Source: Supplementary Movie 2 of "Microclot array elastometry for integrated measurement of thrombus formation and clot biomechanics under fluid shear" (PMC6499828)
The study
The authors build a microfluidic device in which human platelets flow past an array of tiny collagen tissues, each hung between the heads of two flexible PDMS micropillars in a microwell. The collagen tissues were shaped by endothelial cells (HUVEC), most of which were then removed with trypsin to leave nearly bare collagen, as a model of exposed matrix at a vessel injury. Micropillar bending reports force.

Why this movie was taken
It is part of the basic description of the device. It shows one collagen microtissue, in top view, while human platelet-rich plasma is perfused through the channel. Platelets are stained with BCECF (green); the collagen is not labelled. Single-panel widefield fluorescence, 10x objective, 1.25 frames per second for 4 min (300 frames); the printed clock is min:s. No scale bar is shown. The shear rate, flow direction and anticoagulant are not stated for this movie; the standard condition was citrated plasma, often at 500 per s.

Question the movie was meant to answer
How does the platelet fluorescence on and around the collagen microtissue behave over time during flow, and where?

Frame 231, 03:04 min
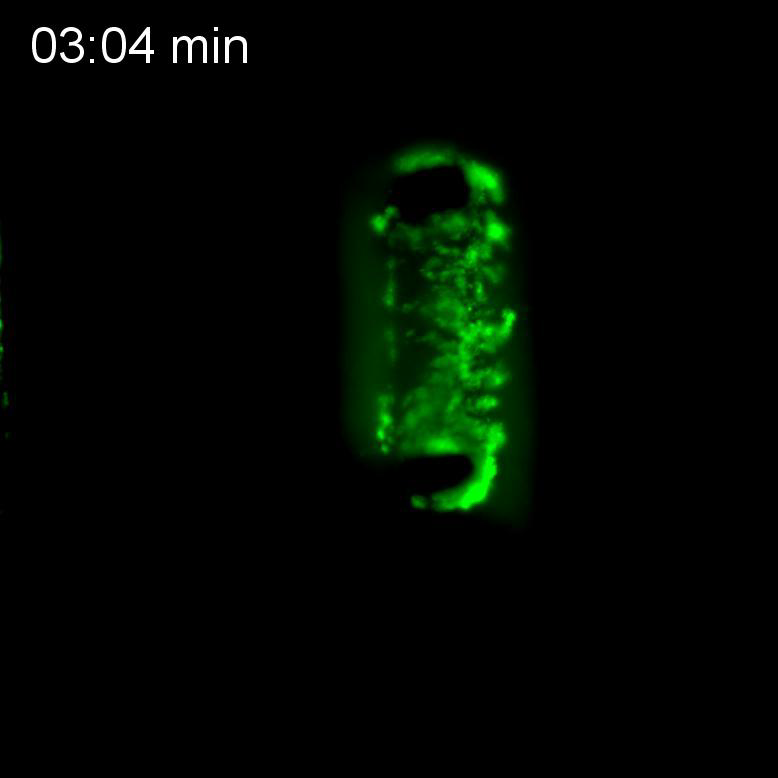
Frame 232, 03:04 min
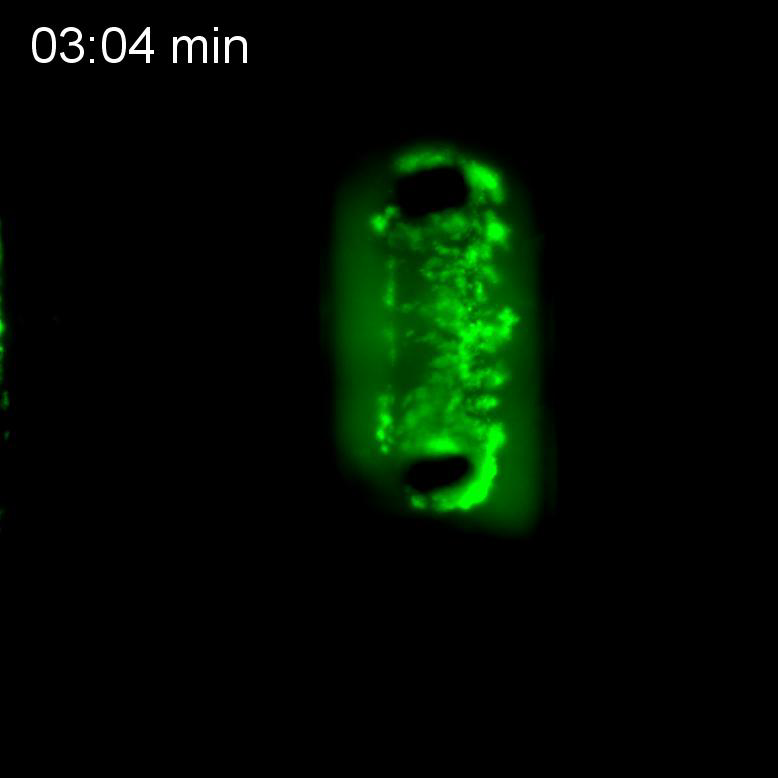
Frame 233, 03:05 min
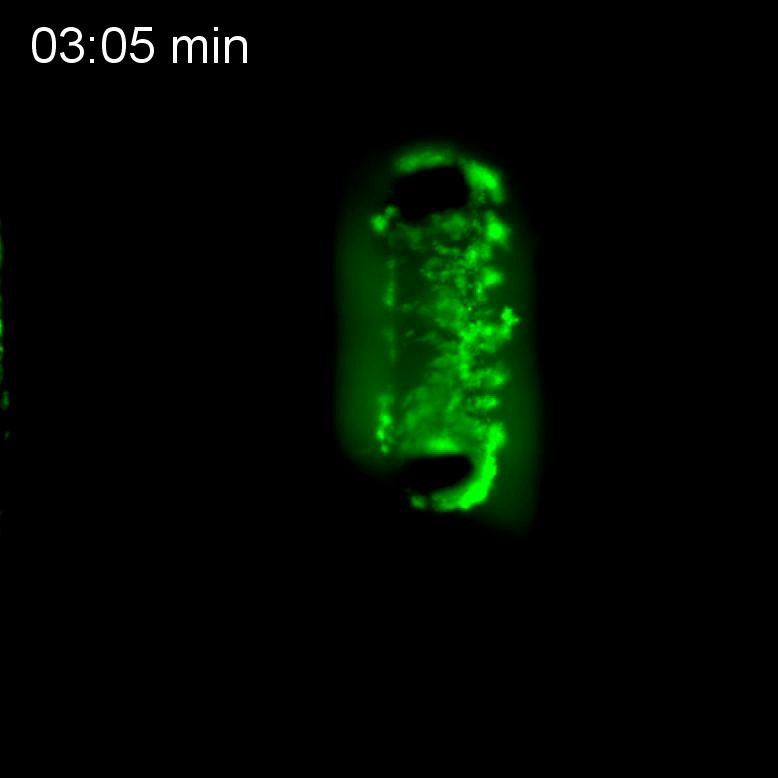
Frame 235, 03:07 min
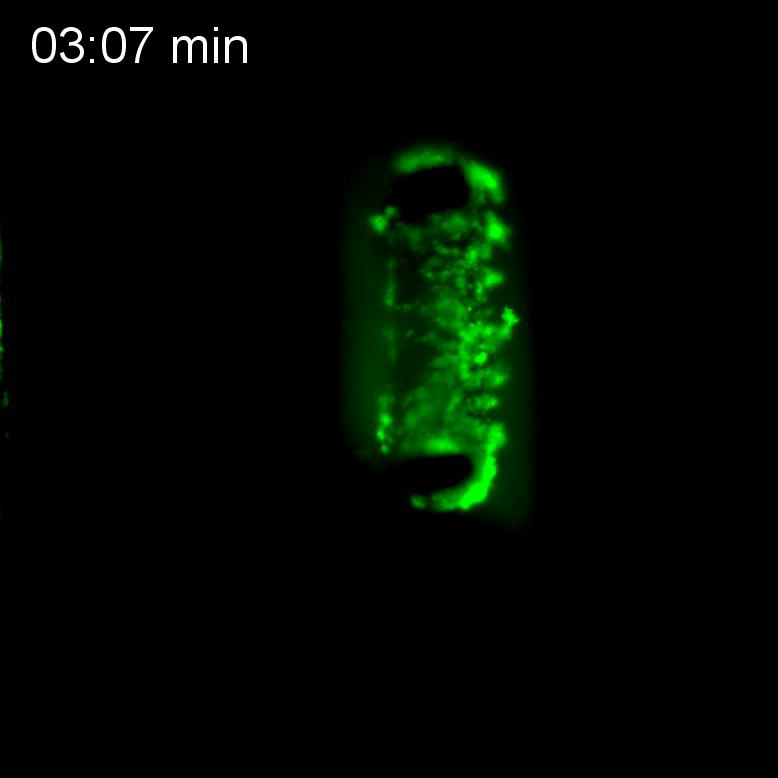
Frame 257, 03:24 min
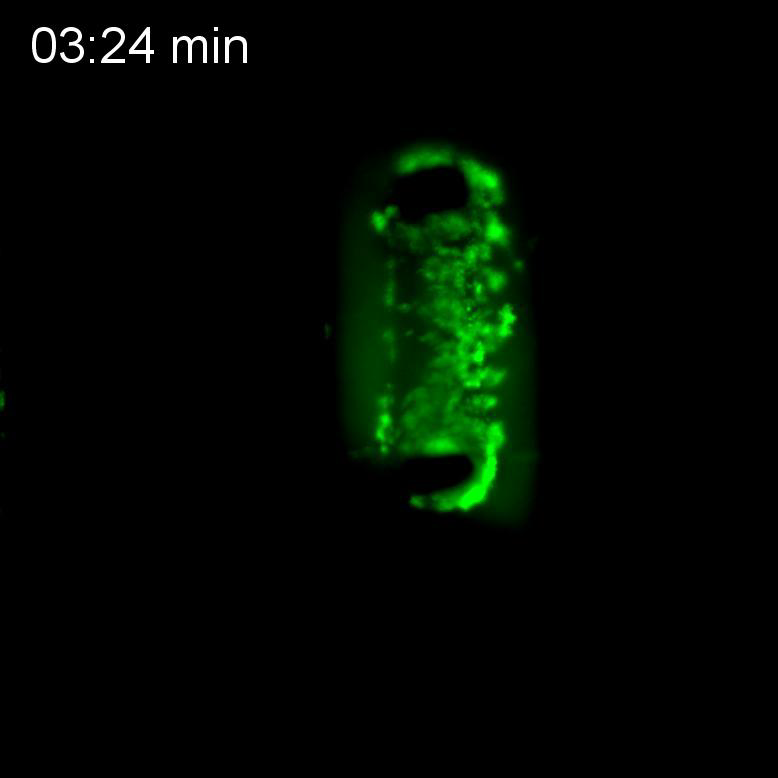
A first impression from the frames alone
Bursts of diffuse platelet signal recur about every ten seconds late in the movie. Seen: the well haze rises at 3:04, 3:15 and 3:24-3:25, each for only two to three seconds, at intervals of roughly 10 to 11 s. The notes treat them as chance groups of suspended platelets. Three events are few, but the near-equal spacing suggests a periodic source: pump stepping, a pressure oscillation, or aggregates repeatedly building and breaking off upstream. The strongest burst coincides with two clump captures, so delivery itself may be pulsatile. Release of free dye from lysing platelets or a brief focus or light change are alternatives; banding across the strip favours moving masses.

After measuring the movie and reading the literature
Three passing platelet pulses, no lasting rhythm
Three brief flashes of platelet fluorescence do cross this one well 13 frames apart, but they look like batches of platelet material streaming past in plasma that had a clumping agent added, and the rest of the movie shows no ten-second rhythm.

Three times in about twenty seconds, late in this one movie, the whole well brightens for two or three frames and clears. The peaks, at frames 232, 245 and 258, are 13 frames (10.4 s) apart and stand 37, 10 and 11 grey levels over a noise of about 1. The observation is right. The rhythm read into it is not supported.

First, what could not be tested or failed. The upstream channel is out of view, there is no pump record, and neither other movie shows platelets. The idea that pulsed delivery builds the clot failed: new clumps do appear at frames 233-235 and 246, but such steps happen about 3.5 times per frame throughout, and 0 of 3 bursts exceed that background.

The rhythm rests on two gaps. Twenty of 23 slots at that spacing are empty, including all three after the last burst. With the bursts masked there is no correlation at 13 frames (-0.04), while an artificial rhythm two or three grey levels tall is detected; one level would be missed. Smaller rises at frames 254 and 291 fall off the beat. Three random times in this stretch give equal gaps about 6% of the time, before counting that the pattern was noticed afterwards. A steady pump cycle is therefore very unlikely; a brief upstream cycle is possible but untested.

What is well supported is that something moves through. The light adds about 40 levels to dim and bright pixels alike in the main well, and the tissue neither shifts nor blurs. It comes as bands along x: in 7 of 7 burst frames the band pattern on one side of the strip matches the other side in the same frame (mean 0.90) and not in other frames (0.08). A clump string tears away leftwards at frame 126, so flow very probably runs along x. One measurement is less clean: the neighbour at the image edge brightens in frame 232 too, and there the rise grows with baseline, so a shared optical change is unlikely rather than excluded.

The likely material is platelet aggregates, but that is inference. The movie description says 10 uM ADP, a clumping agent, was in the flowing plasma, and Supplementary Fig. 21 shows large clots and small aggregates in the channel with 5 uM ADP. A parcel of free dye or resuspended single platelets is not excluded.

The paper uses the movie only for gradual accumulation. Cyclic shedding of platelet thrombi on collagen is known (PMC3502277). What remains is a small technical note on one movie.

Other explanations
1. Steady periodic source, such as the pump (about 4%). For: 13/13 gaps; a syringe pump was used and such pumps can oscillate (PMC10007838). Against: 20 of 23 slots on the 13-frame comb are empty (-1.0 to 1.6); with bursts masked the lag-13 autocorrelation is -0.04 (permutation 95% limit 0.09), whereas an injected comb of height 2 gives 0.17 and height 3 gives 0.34; height 1 (0.03) would be missed. 
2. Short upstream cycle of clot growth and breakage, three turns (about 10-12%). For: late onset and equal gaps. Against: only two gaps; equal gaps within one frame arise 6.4% of the time by chance for three random times in frames 232-300, before allowing for after-the-fact choice; 254 and 291 do not fit. The visible neighbour at the left edge loses signal at frames 190-192, 40 frames earlier and downstream. 
3. Lamp, gain or focus (about 2%). Against: additive, banded, no blur. For: the left-edge neighbour rises in the same frame 232 (1.21 to 3.20). There the rise grows with baseline (+6.5, 22, 27, 38 for bins 1-10, 10-30, 30-70, 70-130, then 21.5 above 130), so additivity is not shown at the neighbour; the image edge and the zero floor limit that test. A batch crossing both wells also fits. 
4. A parcel of free dye (about 4%). Not excluded by the bands; argued against only by fast clearing and discrete bands. 
5. Bubble or flow jolt stirring up settled platelets (about 5%): not separable here.

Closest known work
Nearest: PMC3502277 (opened, passages): cyclic formation and embolisation of small platelet thrombi on collagen, whole blood, 1500 per s, with ADP-receptor block. Same: recurrent shedding over collagen. Different: seen on the thrombus, inhibitor present; no passing haze. What is left as new here: only that batches of diffuse platelet signal pass one well in ADP-treated plasma. 
PMC4846989 (opened, passages): aggregates formed upstream in a peristaltic pump stick to a collagen-coated channel; rat PRP and blood, no burst timing. 
PMC3880267 (opened, passages): thrombus detachment in a stenotic microchannel, scored by flow resumption. 
PMC10007838 (opened, passages): syringe pumps oscillate through motor and lead screw; no platelets. 
PMC7231304 (opened, passages): stepper-motor flow fluctuation. 
PMC6499828 (source, opened): ADP in plasma gives large platelet-rich clots.

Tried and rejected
Autocorrelation: the lag-13 peak (0.20) is made by the three bursts alone. Phase folding: nothing outside the bursts. Comb prediction: 20 of 23 empty. Injection control: combs of height 2 and above detected, height 1 not. Capture excess during bursts: none, 0 of 3; I had first counted the captures as support and withdraw that. Raw left/right band correlation was not decisive by itself (0.75-0.90 in the burst frames, null 95th percentile 0.79); the envelope-removed test settles it. Lamp, gain, focus, drift, duplicates, saturation. A global dip at frames 150-151 is unexplained. Frames 20, 118 and 143 are one-sided or local, not bursts.

